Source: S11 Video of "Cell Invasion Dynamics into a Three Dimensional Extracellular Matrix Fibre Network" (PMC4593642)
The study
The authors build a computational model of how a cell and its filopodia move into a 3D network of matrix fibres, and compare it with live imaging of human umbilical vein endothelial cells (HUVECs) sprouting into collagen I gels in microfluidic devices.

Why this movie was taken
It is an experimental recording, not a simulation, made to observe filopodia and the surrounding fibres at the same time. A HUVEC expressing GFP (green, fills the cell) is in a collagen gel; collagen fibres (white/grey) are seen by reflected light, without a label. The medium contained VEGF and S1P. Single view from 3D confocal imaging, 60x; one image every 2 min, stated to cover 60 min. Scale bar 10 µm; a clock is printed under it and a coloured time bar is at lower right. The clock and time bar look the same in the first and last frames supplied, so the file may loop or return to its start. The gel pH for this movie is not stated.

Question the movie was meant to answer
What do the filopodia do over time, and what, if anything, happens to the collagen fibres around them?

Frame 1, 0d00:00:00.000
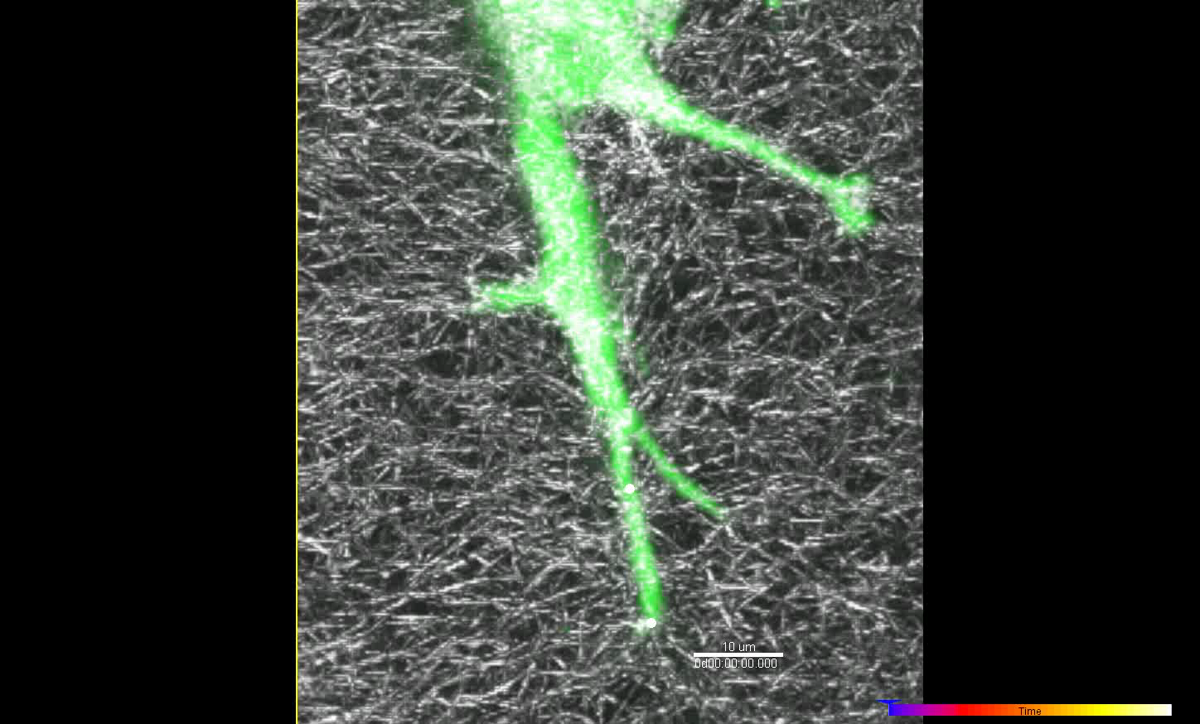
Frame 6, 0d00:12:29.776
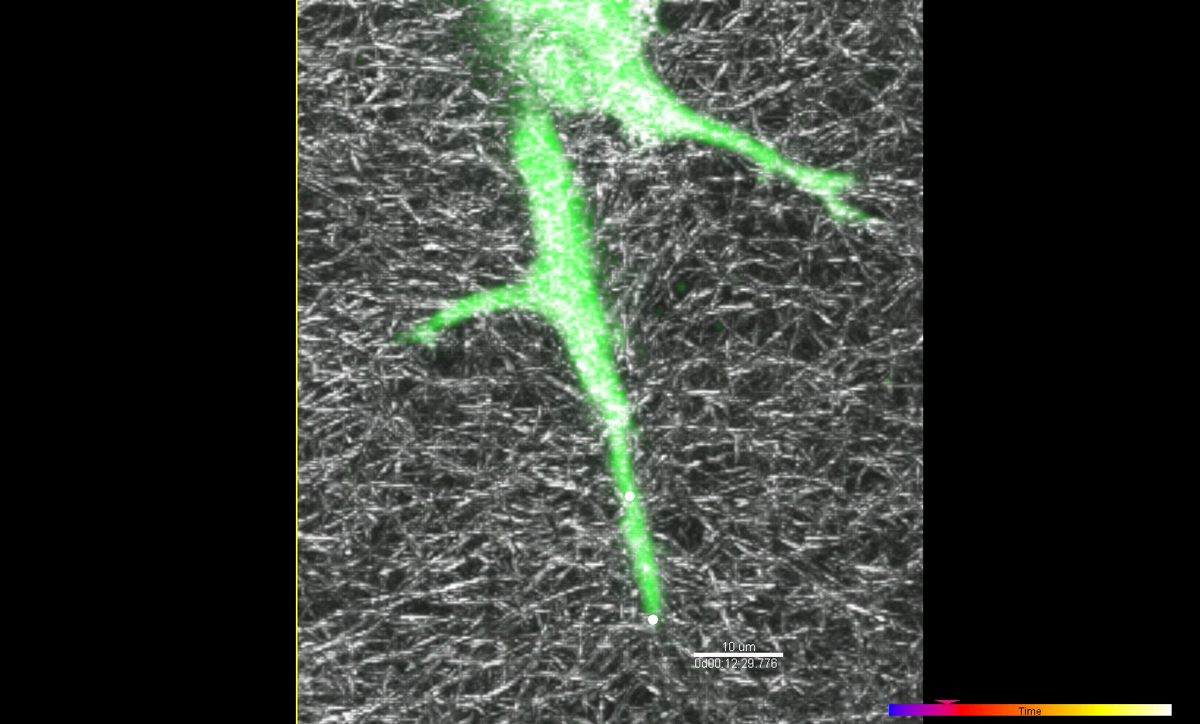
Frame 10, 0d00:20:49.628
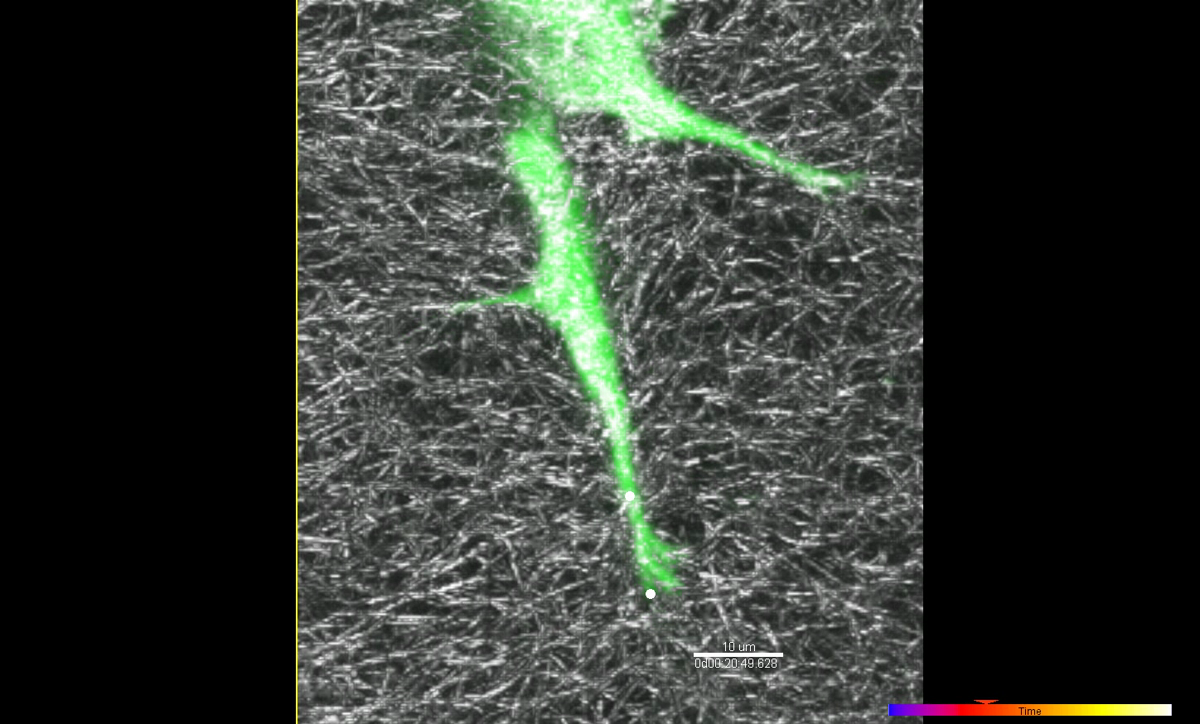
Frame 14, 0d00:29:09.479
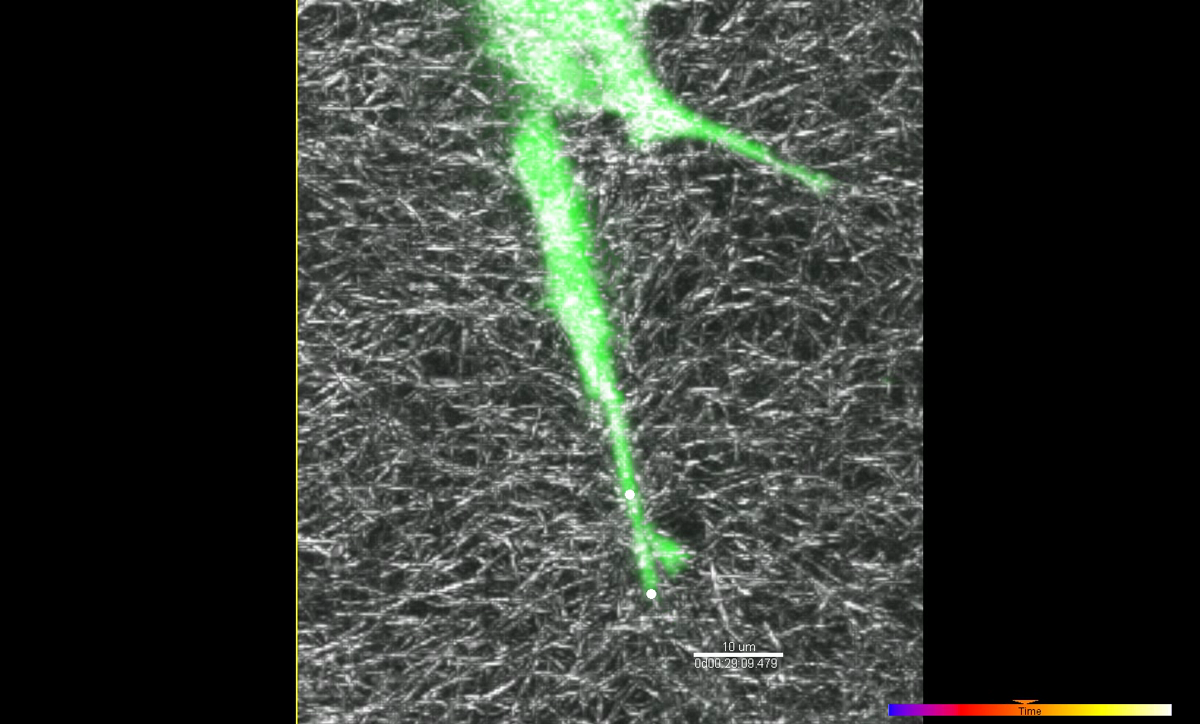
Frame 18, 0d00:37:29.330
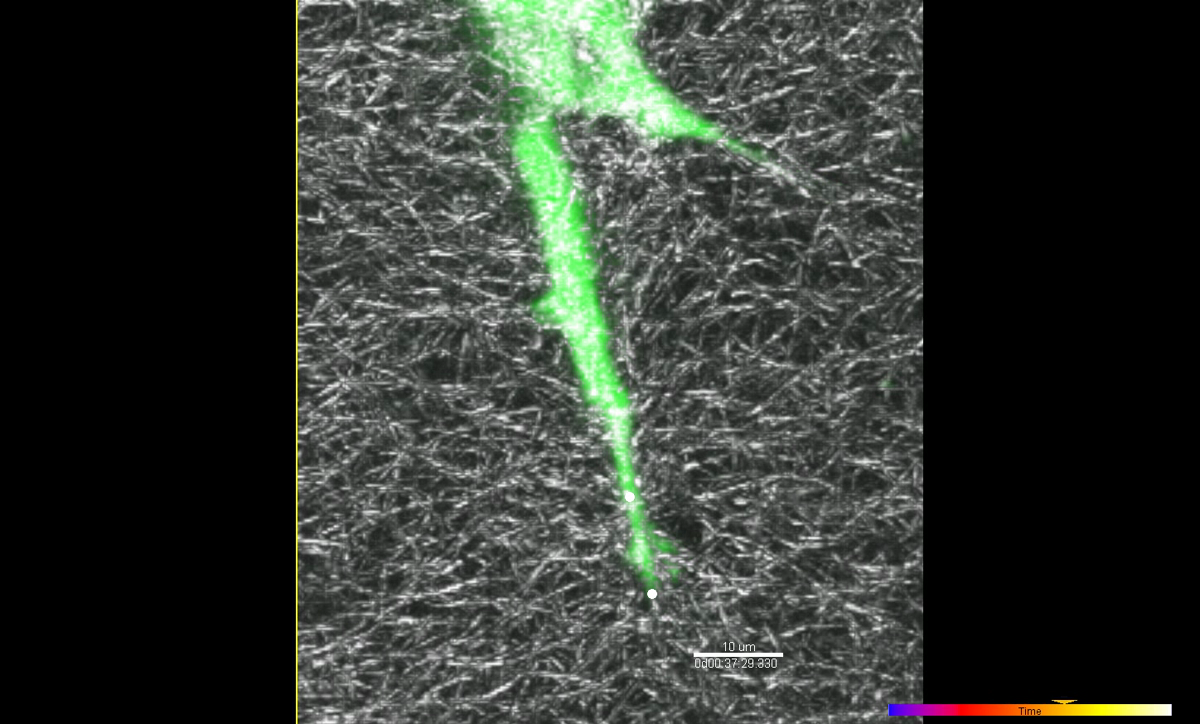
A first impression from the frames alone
Protrusions empty of GFP while still long, and only later shorten or let go. Frames: the slender fork is thinner in frame 2, before it disappears. The side branch is a thin strand in frame 10 and a stub in frames 12-13. The separate arm becomes faint and patchy along its outer part in frames 16-18, while its base thickens, and is a blunt stub by frame 20. Three protrusions of different width therefore follow the same order. Inference: cytoplasm may be squeezed or drawn back while the tip still holds, leaving a thin tether that fails, instead of the tip releasing first and contents following. The leading end narrows the same way in frames 24-28, so it may be next to collapse. Caliber loss could be an early marker of failure.

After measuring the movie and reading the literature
One cell branch thins before it shortens
In one of four retreating protrusions measured, a side branch of a blood-vessel cell in collagen lost most of its fluorescent contents before most of its length, while the collagen it had pulled stayed mostly displaced; the other three did not clearly follow this order.

No membrane marker, adhesion marker or myosin block exists in these movies, so the cause and the true tip position are untested. What can be tested is order: does a protrusion lose contents before length? That is clear in 1 of 4 retreating protrusions measured, mixed in 2 and not followed in 1.

The clear case is the side branch. S11 has only 15 time points, four minutes apart, but S12 shows the same branch every two minutes. It is longest near 14.6 min. By 18.7 min its GFP content is down 70%, and its middle has narrowed from 60-65 px to 6-13 px, while farthest GFP has moved back 18%. The large shortening follows at 20.8 min. The authors' length curve, read by eye, agrees. Against this, the thread is broken and faint, and by its continuous outline 32% of length is already gone at 18.7 min. Main-shaft brightness is steady, so bleaching is not the cause.

Does the tip still hold meanwhile? The tracked collagen point has made only 21% of its eventual recoil at 18.7 min and 49% at 20.8 min; fibres ahead of the tip show 18% and 34%. Recoil follows length rather than content, which fits a thread still holding. But slow gel recoil would look similar, control patches drift, and a small early recoil cannot be told from scatter. That contraction squeezes contents out is inference only.

The other protrusions limit the claim. The arm's end withdrew about 6-7 um at nearly full width before it thinned; its base did not thicken, and it later refilled and advanced. The fork has two time points. The leading shaft stayed thin to the end without collapsing. In S14, another cell, content and length first fell together and only later did content fall faster. In S1 a broad process tapered to a wedge with no thread. So thinness is not shown to predict failure.

The paper's Fig 5 plots this branch's length and speeds and the fibre's speed, and the text reports rapid retraction and fibre relaxation; the passages read give no width or content. The nearest paper opened describes contents retreating from growth cones while attached filopodia remain as retraction fibres. What is left as new is the timing in one branch: a new case of a known kind, of modest interest.

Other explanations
1) Adhesion weakens first and withdrawal and thinning go together (the paper's retractile phase: zero or weak tip adhesion). Fits arm, S1 and early S14; for the side branch needs delayed gel recoil. About 25% there. 2) Detection floor: a thinning thread drops below the display floor and compression noise, so the real tip is unknown (18% v 32% length loss). It affects timing, not the width fall from 65-79 to 6-13 px. About 10%. 3) Leaving the imaged stack: the paper describes 3D confocal or collapsed views, so tilt alone should not remove GFP; not excluded. About 5%. 4) Stretching at constant volume: the branch lengthened from 10.4 to 14.6 min with GFP 3941, 3593, 3690; explains mild early narrowing, not the 70% loss. About 5%.

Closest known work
Nearest, opened (passages): PMC3705140, growth-cone pull retraction, where contents retreat while substrate-bound filopodia persist as straight retraction fibres; same kind of event, but neuronal cells on a flat substrate and no content-versus-length timing in the passages read. PMC4593642 (source, opened): same branch, length and fibre motion plotted, no width or content. PMC4643399 (opened, passages): in 3D collagen, retracting adhesions tug repeatedly before uncoupling; no branch-width measure seen. PMC6946139 (opened, passages): HUVEC sprouts in collagen with S1P, protrusion length and gel displacement tracked; no width measure seen. PMC7265309 (abstract opening only): microtubule loss triggers contractile retraction in dendritic cells; mechanism not tested here. Left as new: the two-minute timing of content, length and collagen recoil in one HUVEC branch.

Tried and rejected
Bleaching. Counting S12 as a repeat. Arm base thickening. Leading end about to collapse. Faint arm tether (near noise). My first draft said collagen unloading starts with thinning and speaks against a holding tip; rechecking a check showed that most recoil comes with shortening, so that claim is withdrawn. A first fibre-shift script failed and was replaced.

